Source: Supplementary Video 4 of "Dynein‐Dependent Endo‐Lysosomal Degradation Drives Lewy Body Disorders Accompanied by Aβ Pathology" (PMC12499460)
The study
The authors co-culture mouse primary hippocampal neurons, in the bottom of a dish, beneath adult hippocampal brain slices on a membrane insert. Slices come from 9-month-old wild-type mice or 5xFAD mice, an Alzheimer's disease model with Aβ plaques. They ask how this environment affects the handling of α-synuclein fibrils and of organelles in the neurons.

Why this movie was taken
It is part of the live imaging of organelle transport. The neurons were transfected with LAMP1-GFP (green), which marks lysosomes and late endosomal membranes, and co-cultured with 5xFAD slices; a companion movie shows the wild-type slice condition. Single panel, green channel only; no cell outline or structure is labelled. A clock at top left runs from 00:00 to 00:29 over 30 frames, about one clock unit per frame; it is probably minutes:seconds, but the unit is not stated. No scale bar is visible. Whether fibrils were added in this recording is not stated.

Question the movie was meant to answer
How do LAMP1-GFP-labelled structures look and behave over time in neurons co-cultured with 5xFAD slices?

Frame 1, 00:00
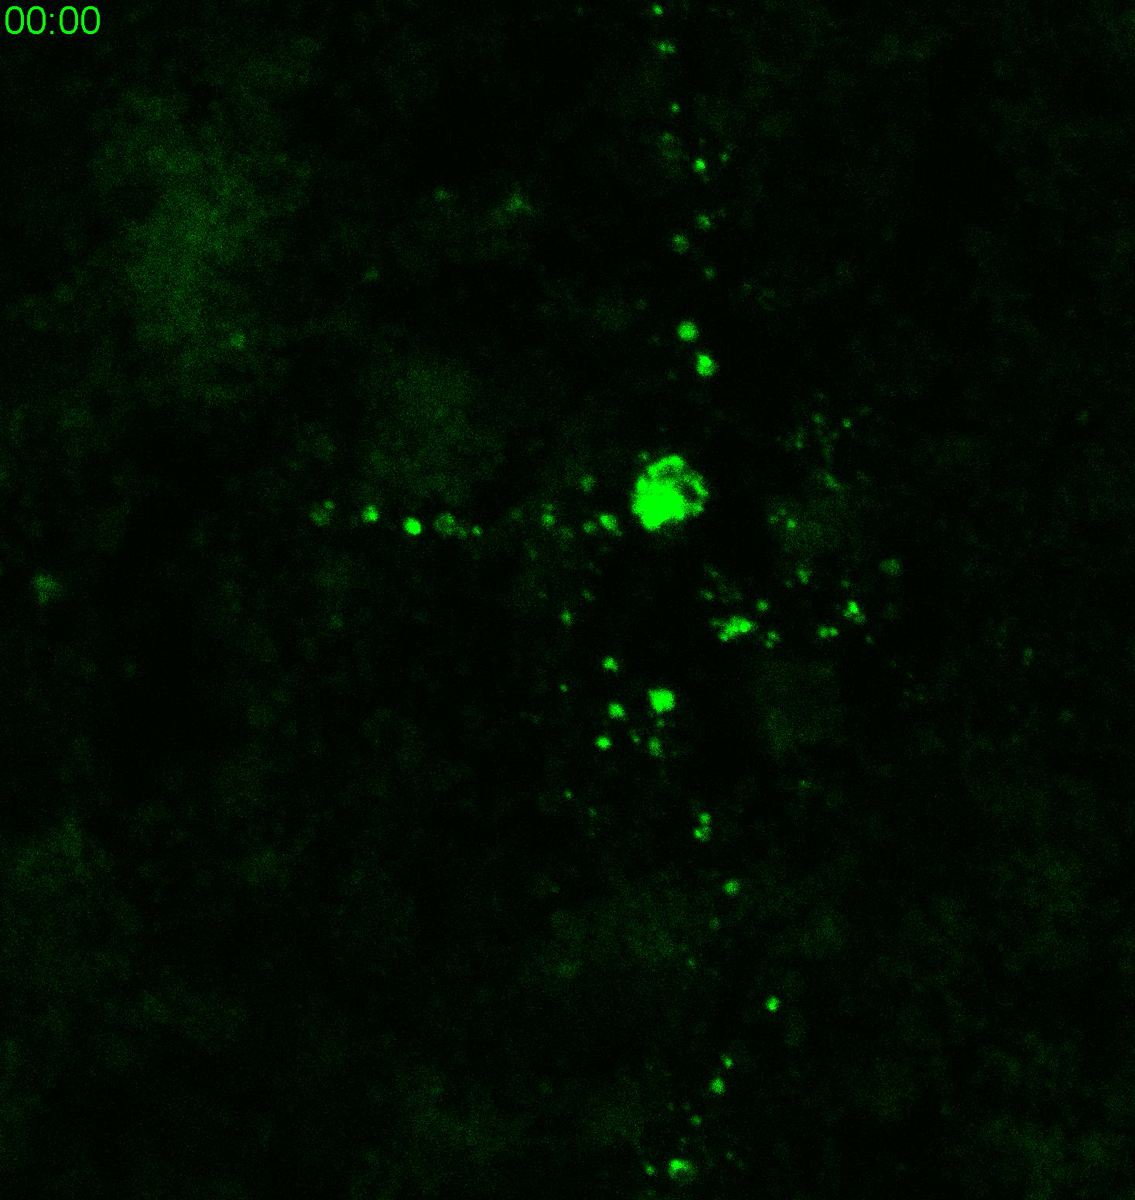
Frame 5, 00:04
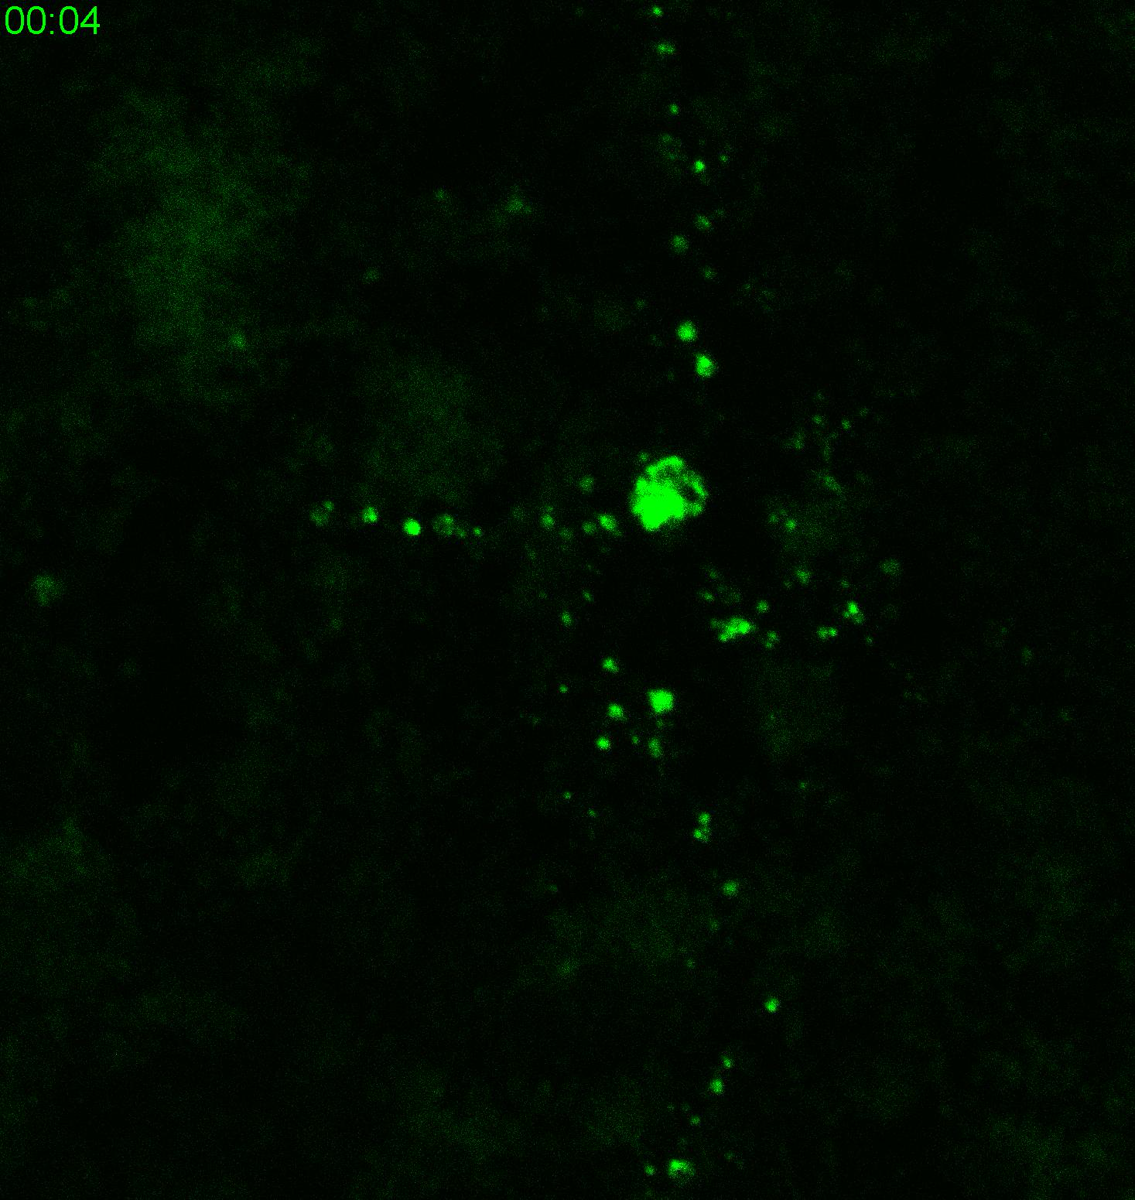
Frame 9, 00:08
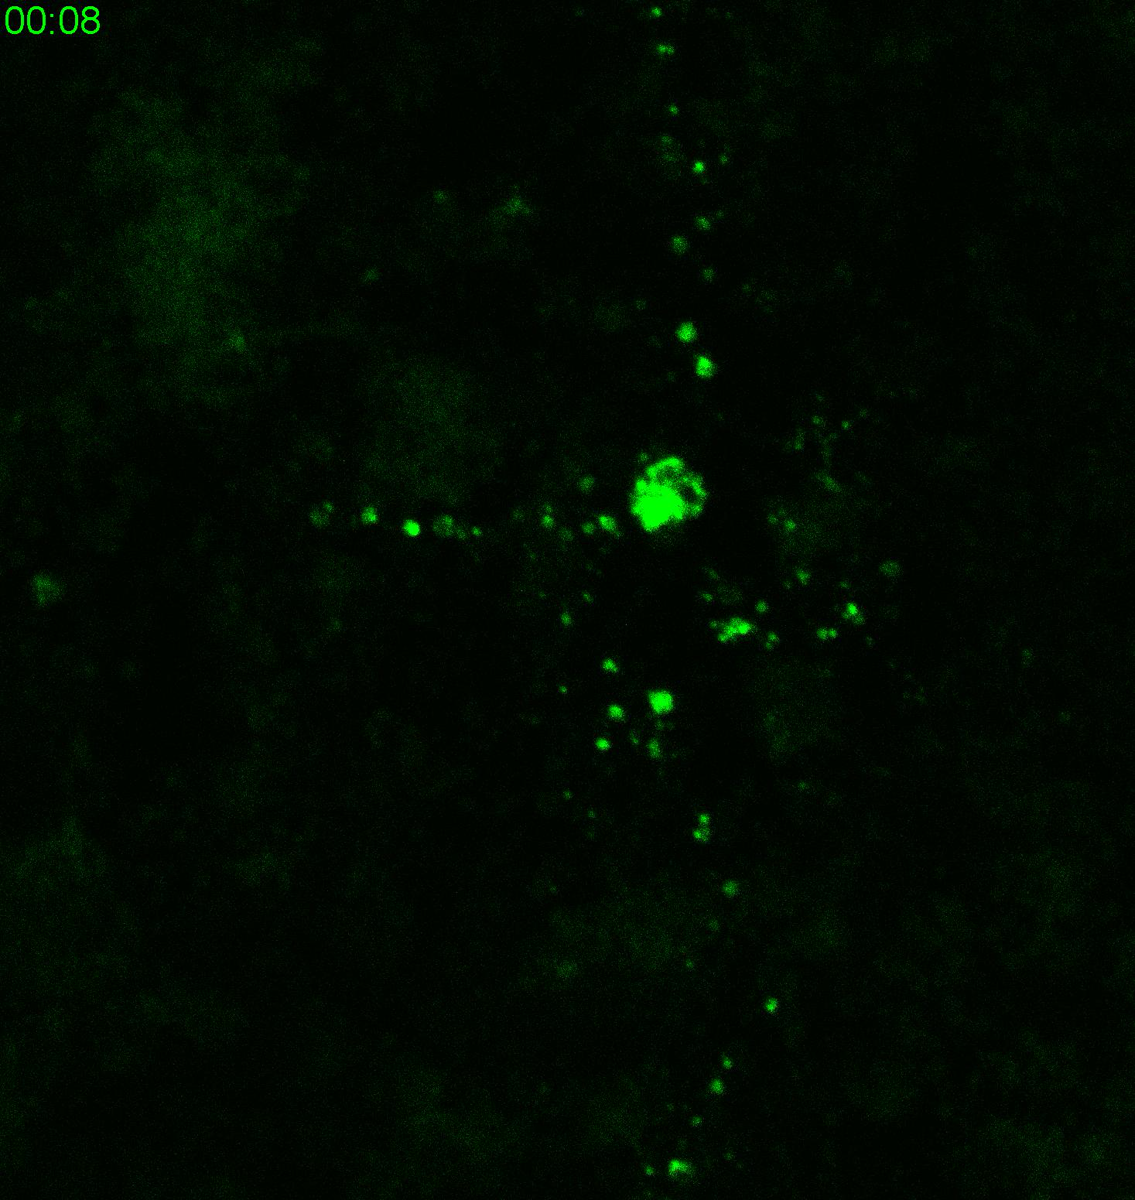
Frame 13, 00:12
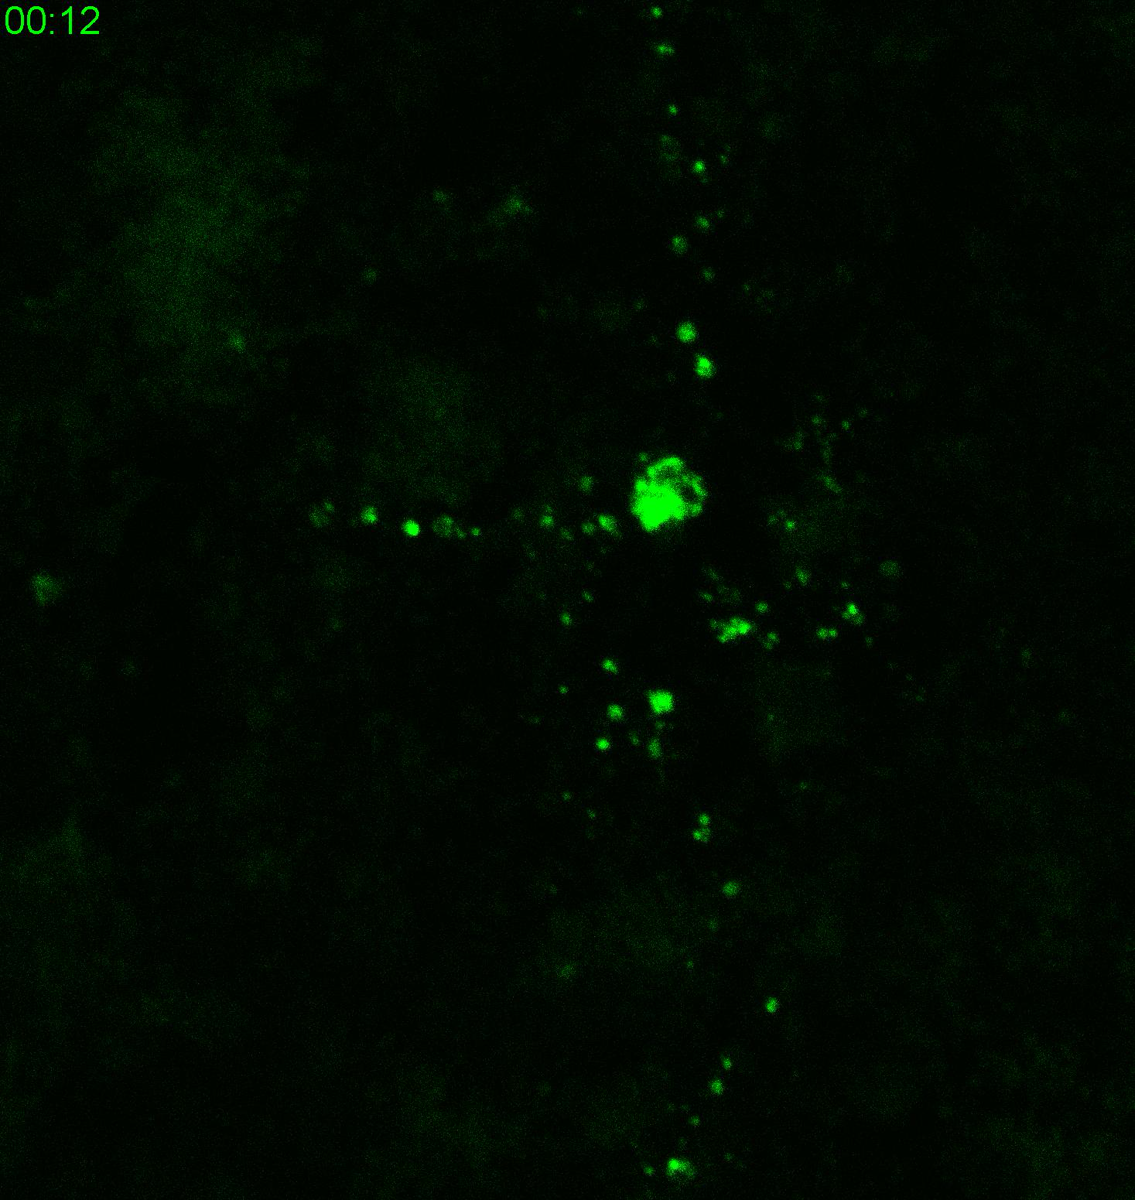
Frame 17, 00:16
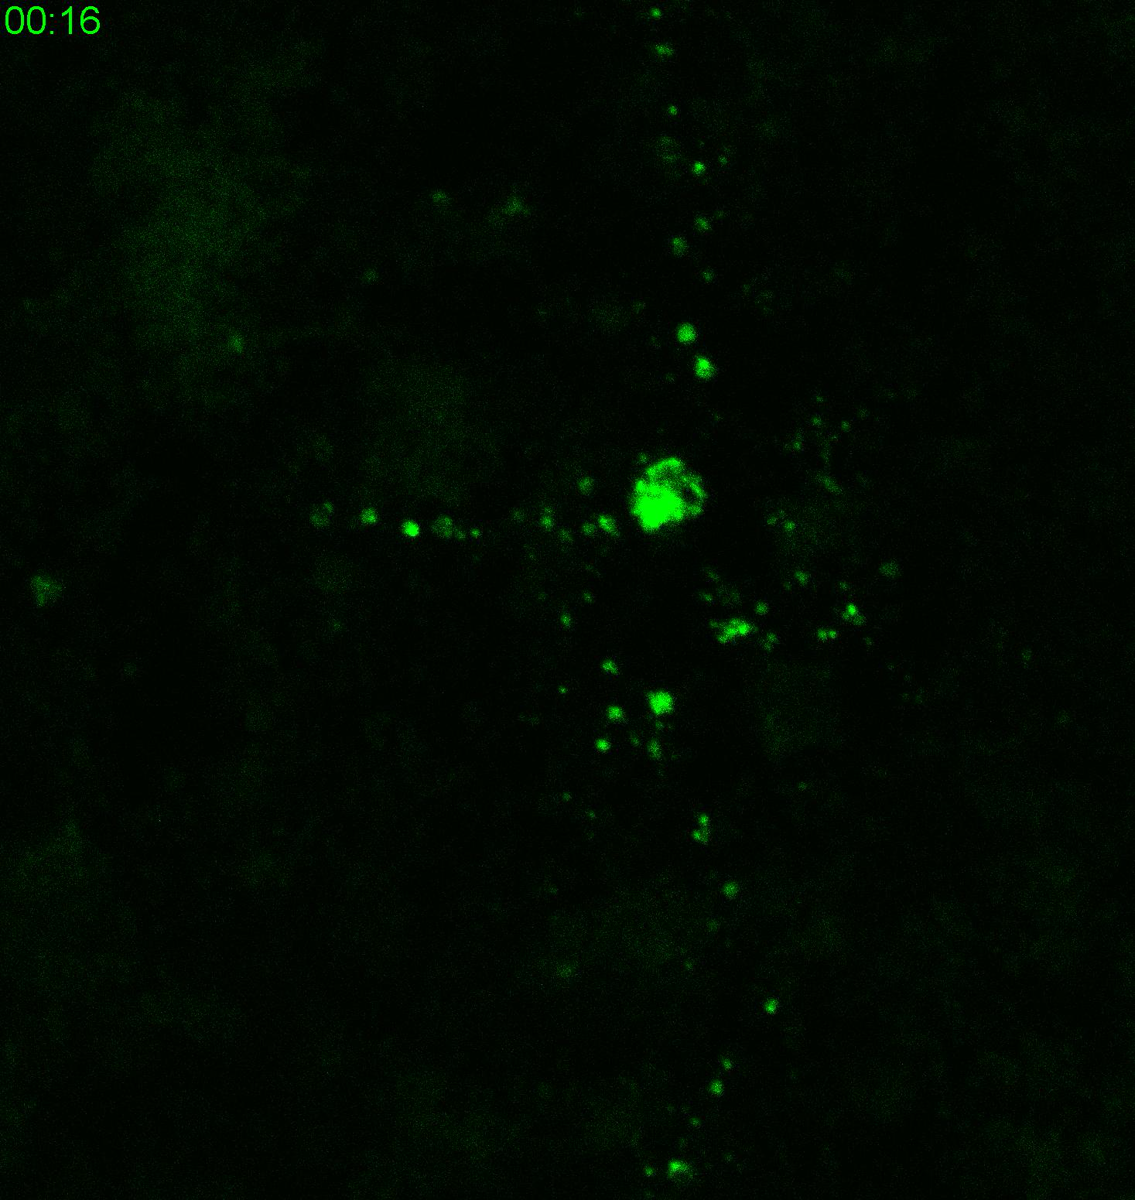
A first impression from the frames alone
The giant LAMP1 compartment is polarised, with a solid half and a half containing pockets. Seen: one mass about seven times as wide as a typical punctum has a saturated, solid side, and an opposite side where LAMP1 membrane curves around two persistent dark pockets. As fading lifts saturation, the solid side begins to look granular while the outline and pockets hold. Inference: it may be a compact aggregate of many lysosomes fused or docked to swollen LAMP1-poor vacuoles, a single compartment with segregated contents, or an engulfed or collapsed cell fragment. The fixed asymmetry is not explained by a simple swollen vacuole.

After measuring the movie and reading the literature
Lopsided clump of lysosomes in one neuron
In one neuron grown under an Alzheimer-model brain slice, a large clump of lysosome marker has a bright packed side and a dimmer side with one clear dark gap, and it looks more like a tight pile of many lysosomes than one giant compartment; whether the cell was alive is unknown.

Neurons normally collect lysosomes on one side of the nucleus, so a lopsided lysosome cluster is not in itself unusual (established knowledge; Videos 5 and 6 show this layout). The question is whether this mass is more than that. It is one object in one cell, with no nuclear, viability or depth information, so cell state and contents cannot be tested.

The object is real and stable. It is about seven puncta wide, and its lower-left half stays brighter throughout (240 v 163, then 203 v 114). Two details need correcting. The 'solid' side is largely saturation: 38% of the mass is clipped in frame 1 and 17% in frame 30. And only one of the two pockets is clearly dark and enclosed; the other is a shallow dip. In unsaturated pixels the texture repeats between independent frame sets (0.98), and 16-17 lobes recur in alternate frames. The bright side is better described as packed, separate structures than as a uniform body.

The pocket need not be a vacuole, though one remains possible. Simulated polarised piles of ordinary puncta gave an equally strong gap in 10-45% of runs, a minority, and a wild-type gap also passed the rule late in its movie.

The state of the cell is less certain. In the wild-type companion, LAMP1-GFP outlines cell body and neurites, and puncta move. Here haze around the mass is near the floor (6.3 v 5.4; wild type 16.5 v 8.2) and puncta are nearly still (patch correlation 0.89 v 0.52). This fits a shrunken or dying neuron, which I slightly prefer. It also fits a live, dimly labelled neuron with the transport block the authors propose. The neurite-shaft test was inconclusive, and similar shares of punctate signal in the two cells, 47% and 43%, do not decide it. If the cell was failing, its stillness would be weak evidence for a specific transport defect.

A look-alike occurs in 1 of 5 other movies, with another marker, and its pocket fades. With one LAMP1 cell per condition, no disease effect can be claimed.

The source reports impaired trafficking, but in the text, legends and figures read it does not describe this object. Figure S7 would not open and may show this cell. Clustered and vacuolated LAMP1 compartments in AD neurons are already described (PMC10112969), as are vacuoles in dying hippocampal cultures (PMC3609765) and organelle-packed cell bodies in 5xFAD (PMC9174056). What remains is a single live example of a known kind.

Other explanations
1. Ordinary lysosome cluster beside the nucleus of a live, dim, transport-blocked neuron (about 30%). For: bright-cluster-beside-dark-nucleus layout in Videos 5 and 6; possible faint shaft; 15% of tracked puncta still moved over 6 px, though tracker errors may account for this. Against: compact round outline, little haze. 
2. Lysosomes docked to, or partly fused with, a swollen LAMP1-rimmed vacuole (about 18%). For: one enclosed, persistent pocket; such vacuoles are known; simulated piles of puncta without a vacuole gave a strong pocket in only a minority of runs (10%, 28%, 45% for N = 30, 45, 60). Against: at N = 60 saturation (1297 px) matched the observed 1272 px and nearly half of runs had a pocket, so a vacuole is not required. The simulation was given its polarity by design and tests only the pocket. 
3. One compartment with segregated contents, or an engulfed fragment or overlying cell (about 7%). Against: many lobes, uneven broken rim; not excluded without z.

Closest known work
Nearest: PMC10112969 (opened, passages read): perinuclear clustering, enlargement and LAMP1-positive vacuoles in AD hippocampal neurons, and enlargement and clustering after PIKfyve block in primary neurons. Same: clustered LAMP1 with vacuoles. Differs: fixed tissue or drug. What is left as new is only a live, one-cell example under a 5xFAD slice. 
PMC3609765 (opened, passages read): PIKfyve inhibition gives LAMP1-labelled vacuoles and death in primary hippocampal neurons. Differs: drug cause. 
PMC9174056 (opened, passages read): PANTHOS, autolysosome-packed blebs around the nucleus in 5xFAD and other AD mice, ending in lysosomal cell death. Differs: LC3 probe, in vivo, transgene in the neuron itself, rosette rather than one-sided pile. 
PMC5235353 (not opened, abstract opening only): A-beta oligomers disturb dynein-driven retrograde transport. 
PMC12499460 (source, opened): impaired lysosome transport; enlarged lysosomes under dynein inhibition.

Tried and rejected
Drift, bleaching and saturation: none creates the asymmetry, but saturation exaggerates the solid half. Noise as source of granularity: rejected by split-frame agreement. Two equal pockets: rejected. 
Results against my reading: a WT gap passed the strong-pocket rule in frames 26-30 (30 v rim 60), so the rule is not specific to this mass; the AD/WT signal shares are too alike to separate cell states; the pocket simulation succeeded only in a minority of runs; the left-neurite profile does not show that shafts are absent, and I withdraw that argument. 
Limits: the tracker hops between neighbours and fails on fading spots, so patch correlation is safer. No scale: WT background blobs up to 82-85 px, AD blobs segmented poorly.

